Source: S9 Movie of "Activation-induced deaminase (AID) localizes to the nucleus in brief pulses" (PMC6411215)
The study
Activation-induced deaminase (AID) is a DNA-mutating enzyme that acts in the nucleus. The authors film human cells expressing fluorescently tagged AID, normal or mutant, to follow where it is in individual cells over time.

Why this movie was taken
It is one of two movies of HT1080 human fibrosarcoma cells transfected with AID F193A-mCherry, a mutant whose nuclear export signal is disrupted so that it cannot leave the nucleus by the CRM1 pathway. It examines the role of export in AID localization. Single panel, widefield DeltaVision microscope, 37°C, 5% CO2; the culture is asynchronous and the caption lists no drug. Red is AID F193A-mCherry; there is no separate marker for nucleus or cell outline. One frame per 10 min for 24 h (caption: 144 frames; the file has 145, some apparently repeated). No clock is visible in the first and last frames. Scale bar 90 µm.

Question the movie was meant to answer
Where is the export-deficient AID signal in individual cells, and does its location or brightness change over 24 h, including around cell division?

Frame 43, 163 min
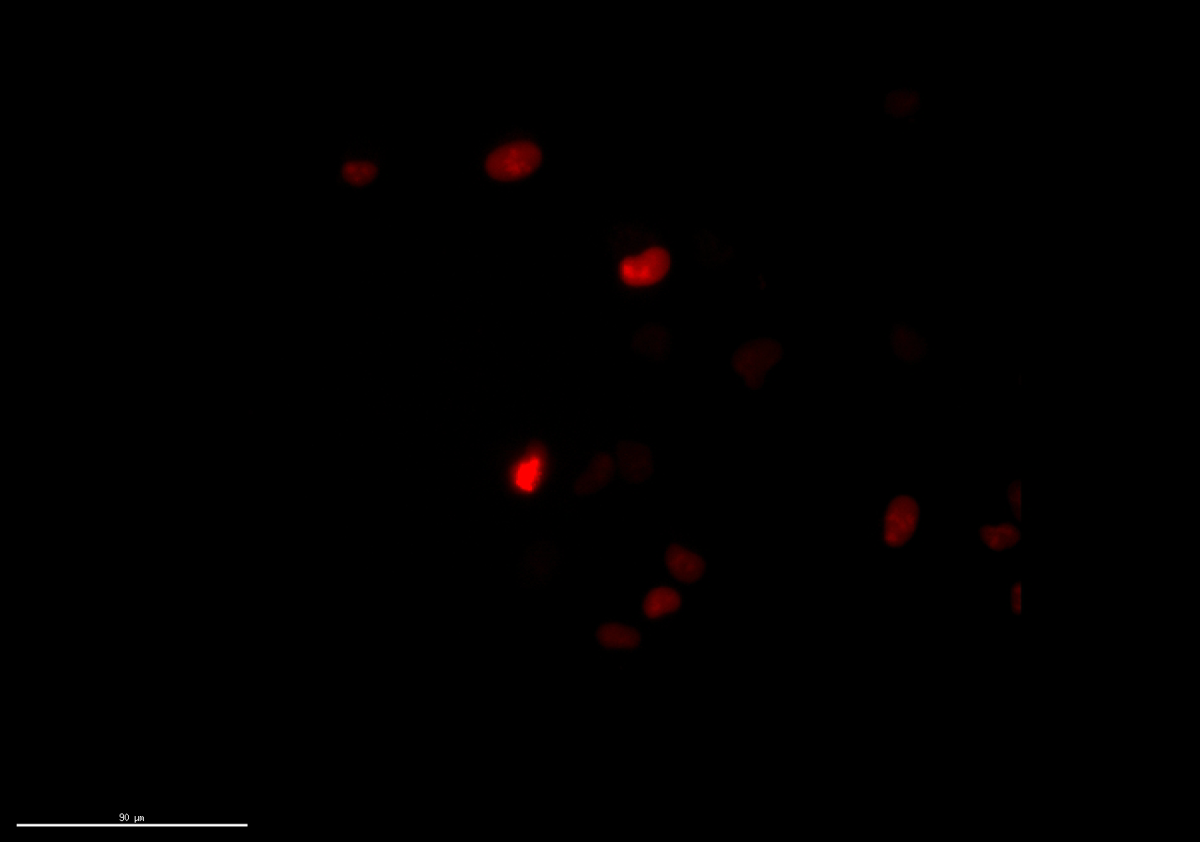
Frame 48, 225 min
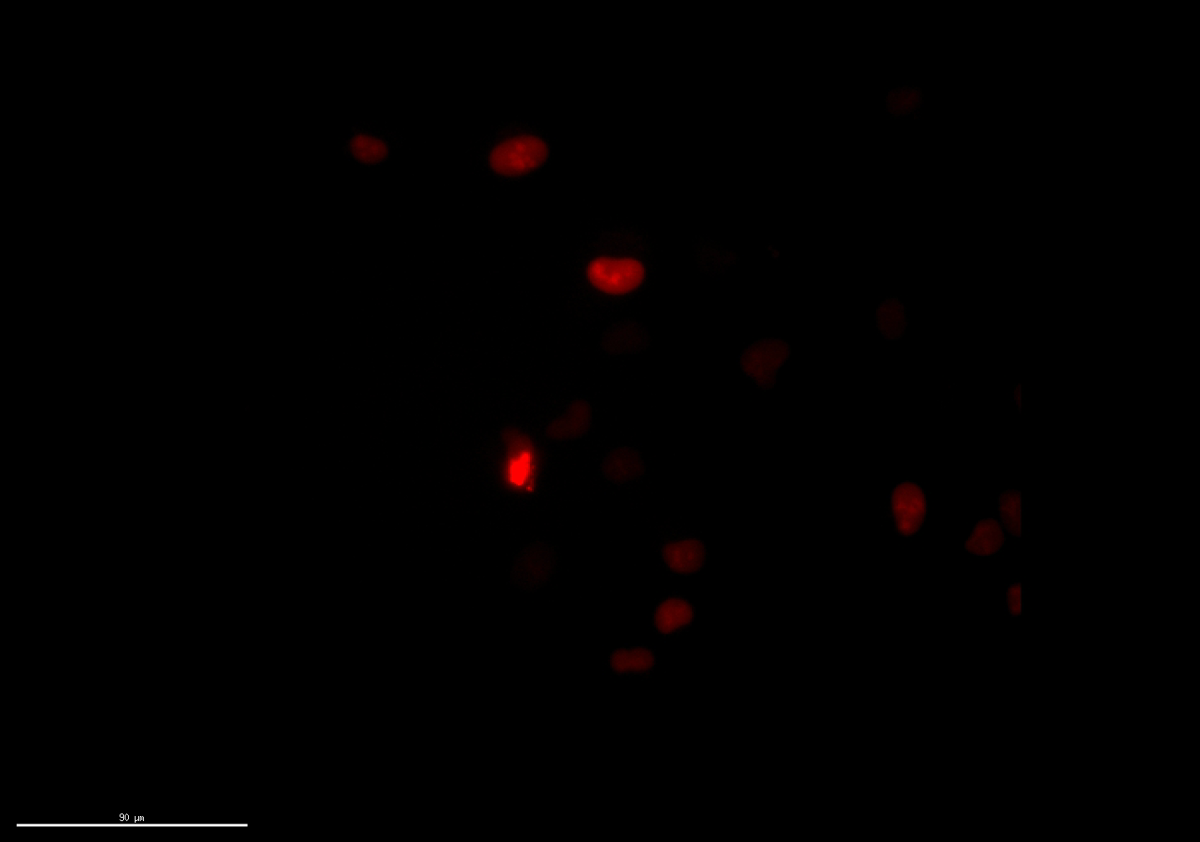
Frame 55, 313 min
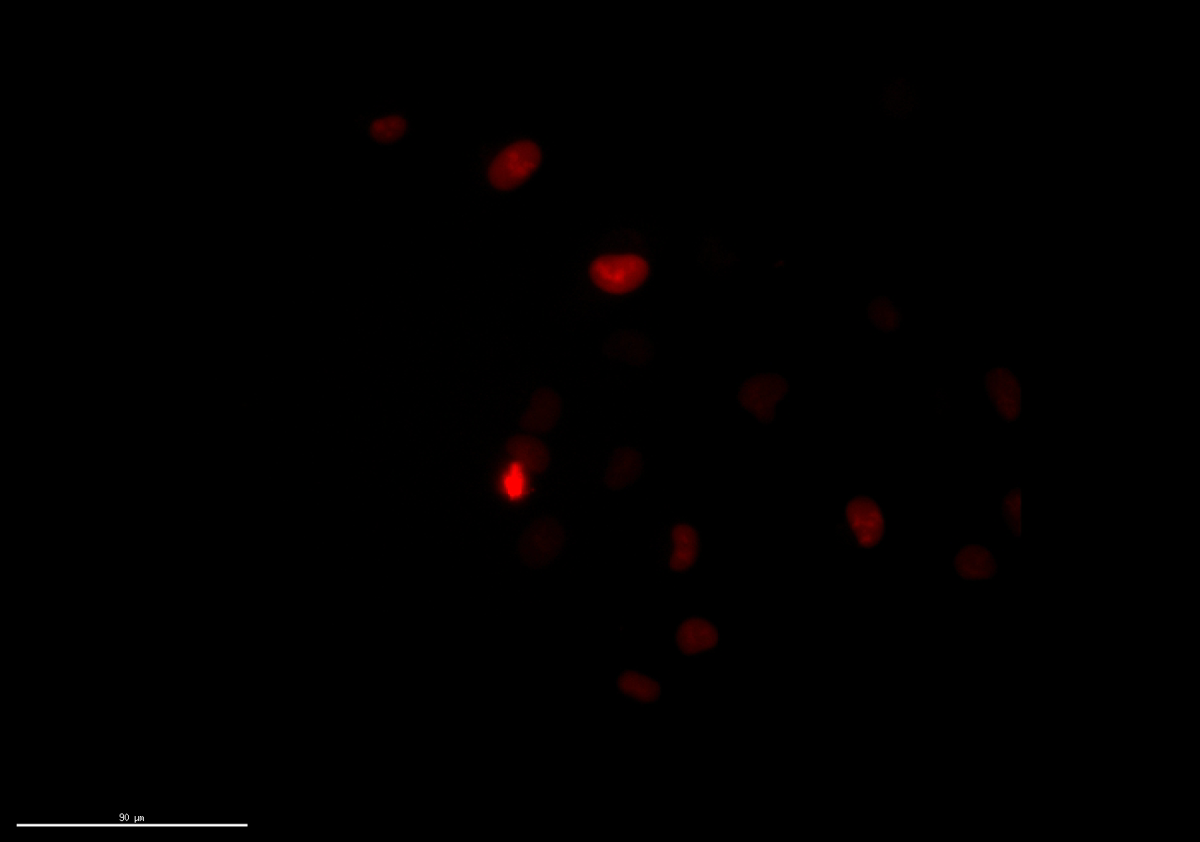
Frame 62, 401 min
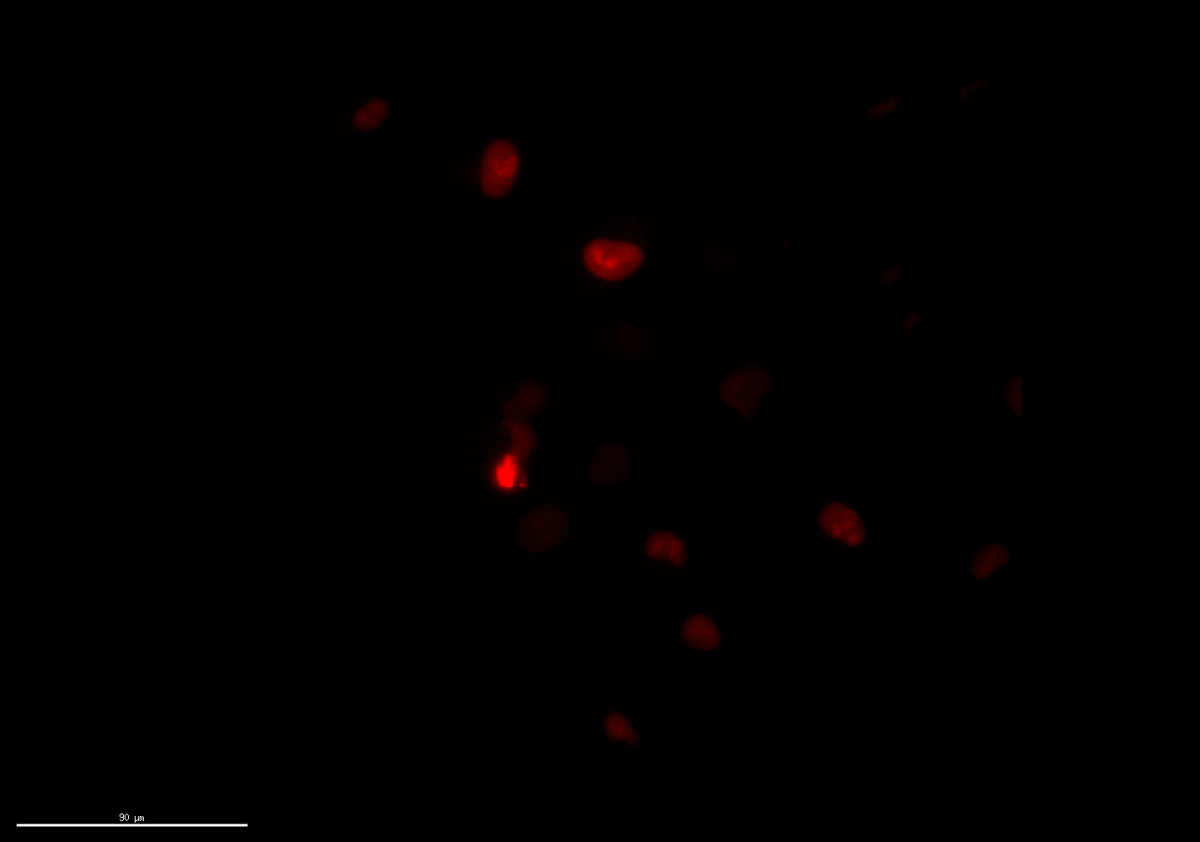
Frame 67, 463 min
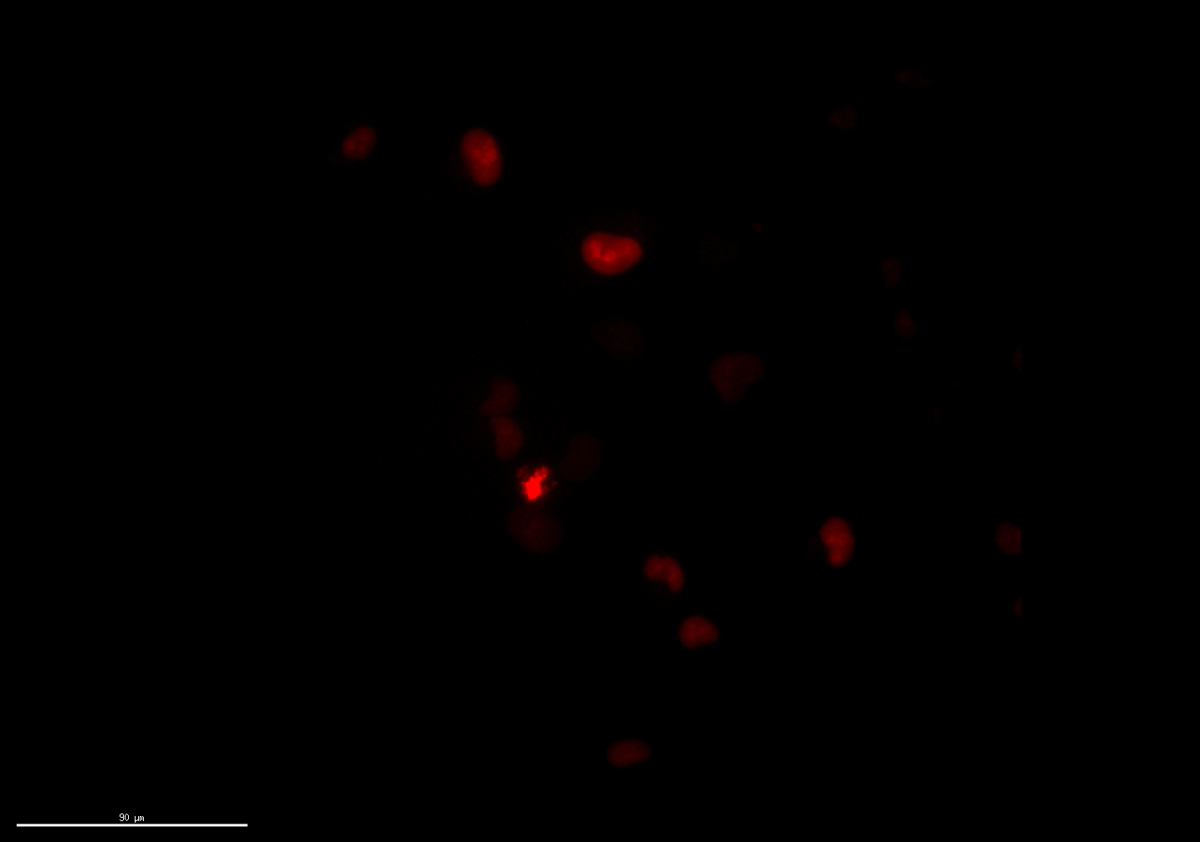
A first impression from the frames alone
Interphase leaks cluster in sister cells of two divisions, with none seen in undivided nuclei. Frames: all four apparent rupturing nuclei belong to two sister pairs, while older nuclei that migrate, notch and bend show no visible leak. The first pair leaks within about three labelled hours of birth. Inference: susceptibility may be inherited from the mother's mitosis through faulty envelope assembly, low lamin, chromosome missegregation or an unseen chromatin bridge. Nucleus-trapped AID could contribute by damaging DNA, but so could imaging stress or cell lineage. In the bright pair the weak end faces away from the sister, which argues against a simple sister-to-sister bridge. The sample is tiny and leaks in faint nuclei could be missed.

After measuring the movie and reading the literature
Nuclear leaks in sister cells, already charted
In this movie the nuclei seen to spill a trapped protein briefly are two pairs of sister cells, but the source paper appears to chart these same events, and in its full chart only 6 of 27 leaking families have both daughters leaking while 10 of 49 leaking cells never divided on camera.

The claim that leaks cluster in sisters and spare undivided nuclei fails beyond this movie. In the paper's Fig 4A, by my count, only 6 of 27 leaking families have both daughters leaking; 6 mothers leak before dividing and 10 leaking cells never divide on camera (33+6+10 = 49, the paper's total). The decisive test, the leak rate of all tracked daughters, could not be run because the figure shows only leaking families. No envelope, chromatin or low-light control was filmed, so cause is untested.

What is seen in S9 is real. A mother divides at frame 29; one daughter loses half its nuclear signal at frame 41 and the other about 40% at frame 44, with a faint halo, then both recover. Their later dips at 81 and 74 are weak: no halo increase and a jump in measured area. The brightest cell divides at frames 88-89. Its upper daughter spills at 99, regains 91% of its signal one frame later, and leaks again at 113, 119 and 125; its sister leaks at 122 and faintly at 129 and 140. The supplied clock is wrong, so first leaks in pair 1 come 2-2.5 h after division. Two other scorable pairs and four undivided nuclei gave no flagged leak, but the detector caught only 9 of the 12 events in the leaking pairs, so weak leaks may be missed.

Elsewhere, one S8 nucleus leaks five times beside a bleb and one S10 nucleus leaks, neither having divided on camera, though both were watched only about 6 h or less. One S8 pair leaks in both sisters.

The likeliest event is a brief envelope rupture that reseals (inferred). At three events in two double-labelled cells AID-GFP enters as F193A leaves; against this, several smaller dips showed no GFP entry and were not checked by eye.

The source already charts the finding: rows '3,2' and '4,3' of Fig 4A fit all 12 event times, a match inferred from timing, and Fig 4C names the frame-99 leak. The authors say division does not set the timer. Catalytically dead H56A pulses in 52/506 cells against 36/289 for wild type, so AID damage is unlikely.

What survives is modest: a leaky daughter's sister leaks in 12 of 33 cases, against 8.6% of all cells. The excess disappears if tracked daughters leak at 20% or more (P=0.07). Shared brightness or scorability could explain it. PMC4962089, opened in passages, gave no sister analysis; Vargas 2012 could not be read. S3 and S7 Figs were not opened.

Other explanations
Percentages are for a contributing role and overlap; causes are untested.
1. Shared mitotic defect (bridge, missegregation, poor envelope assembly), ~20%. For: both sisters leak in 2 S9 pairs and 1 S8 pair, with first leaks 1-2.5 h after division in some. Against: 21 of 27 pedigrees have one leaky daughter; 6 mothers leak before division; undivided cells leak as late as ~20 h into filming. Needs H2B and lamin; not testable here.
2. Shared inherited state or shared scorability (lamin, brightness, surroundings), ~50%. For: would give mild concordance with no mitotic lesion. Against: not tested.
3. Chance within S9, ~30%. Four leaky daughters among 8 falling into two pairs has probability 6/70 = 0.086, post hoc and on only 4 pairs.
4. AID-caused DNA damage, <5% as main cause. Dead H56A: 52/506 cells (10.3%) pulse; wild type 36/289 (12.4%). Catalytically dead F193A or NLS-mCherry was not tested.
5. Imaging stress, 10-20%. No low-light control.
6. Focus, bleaching, saturation or tracking artefact: <3% for the strong events (neighbours steady, cytoplasm gains), but ~30% for the dips at 74 and 81.
7. Regulated import, export or proteolysis pulse (authors' framing), ~10%. Two proteins swapping and haze beside a bleb fit a hole better, but no measurement excludes it.

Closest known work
PMC6411215 (source, opened) is nearest: apparently the same cells and events on sister timelines; differs in calling them attenuation and in giving no sister statistic for F193A. PMC4962089 (opened; abstract and search passages only): spontaneous repeated ruptures in lamin A/C-deficient cells followed with a shuttling fluorescent protein; same event class, no sister analysis in the passages returned. PMC3342953 (Vargas 2012, interphase rupture in cancer cells): attempted, unavailable, not read. PMC8657813, PMC12669966, PMC10933478, PMC7529418: search abstracts only, transient or bleb ruptures. Left as new after these: only an unproven sister excess and the rupture reading of the AID pulses; no hit reported either, which is weak evidence from a limited search.

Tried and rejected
Clock given with the movie: rejected, all 145 frames differ. First tracking script returned nothing; rewritten. Not counted: dips at mitosis (5@85, 5@90, 9@84, 11@26, 11@29), at the image edge (track 20), in very faint nuclei (2, 37, 38, 62), and area jumps or crowding (30@86, 68@136, 11@53). Kept but marked weak: 11@74 and 25@81, which have the same area-jump fault and no ring rise and were kept partly because they fit the paper's marks, so they are not independent support. Many of the 33 S10 and 17 S11 automatic hits are mitoses or segmentation jumps; smaller dips without GFP entry are listed as counter-evidence. H56A concordance was not counted.

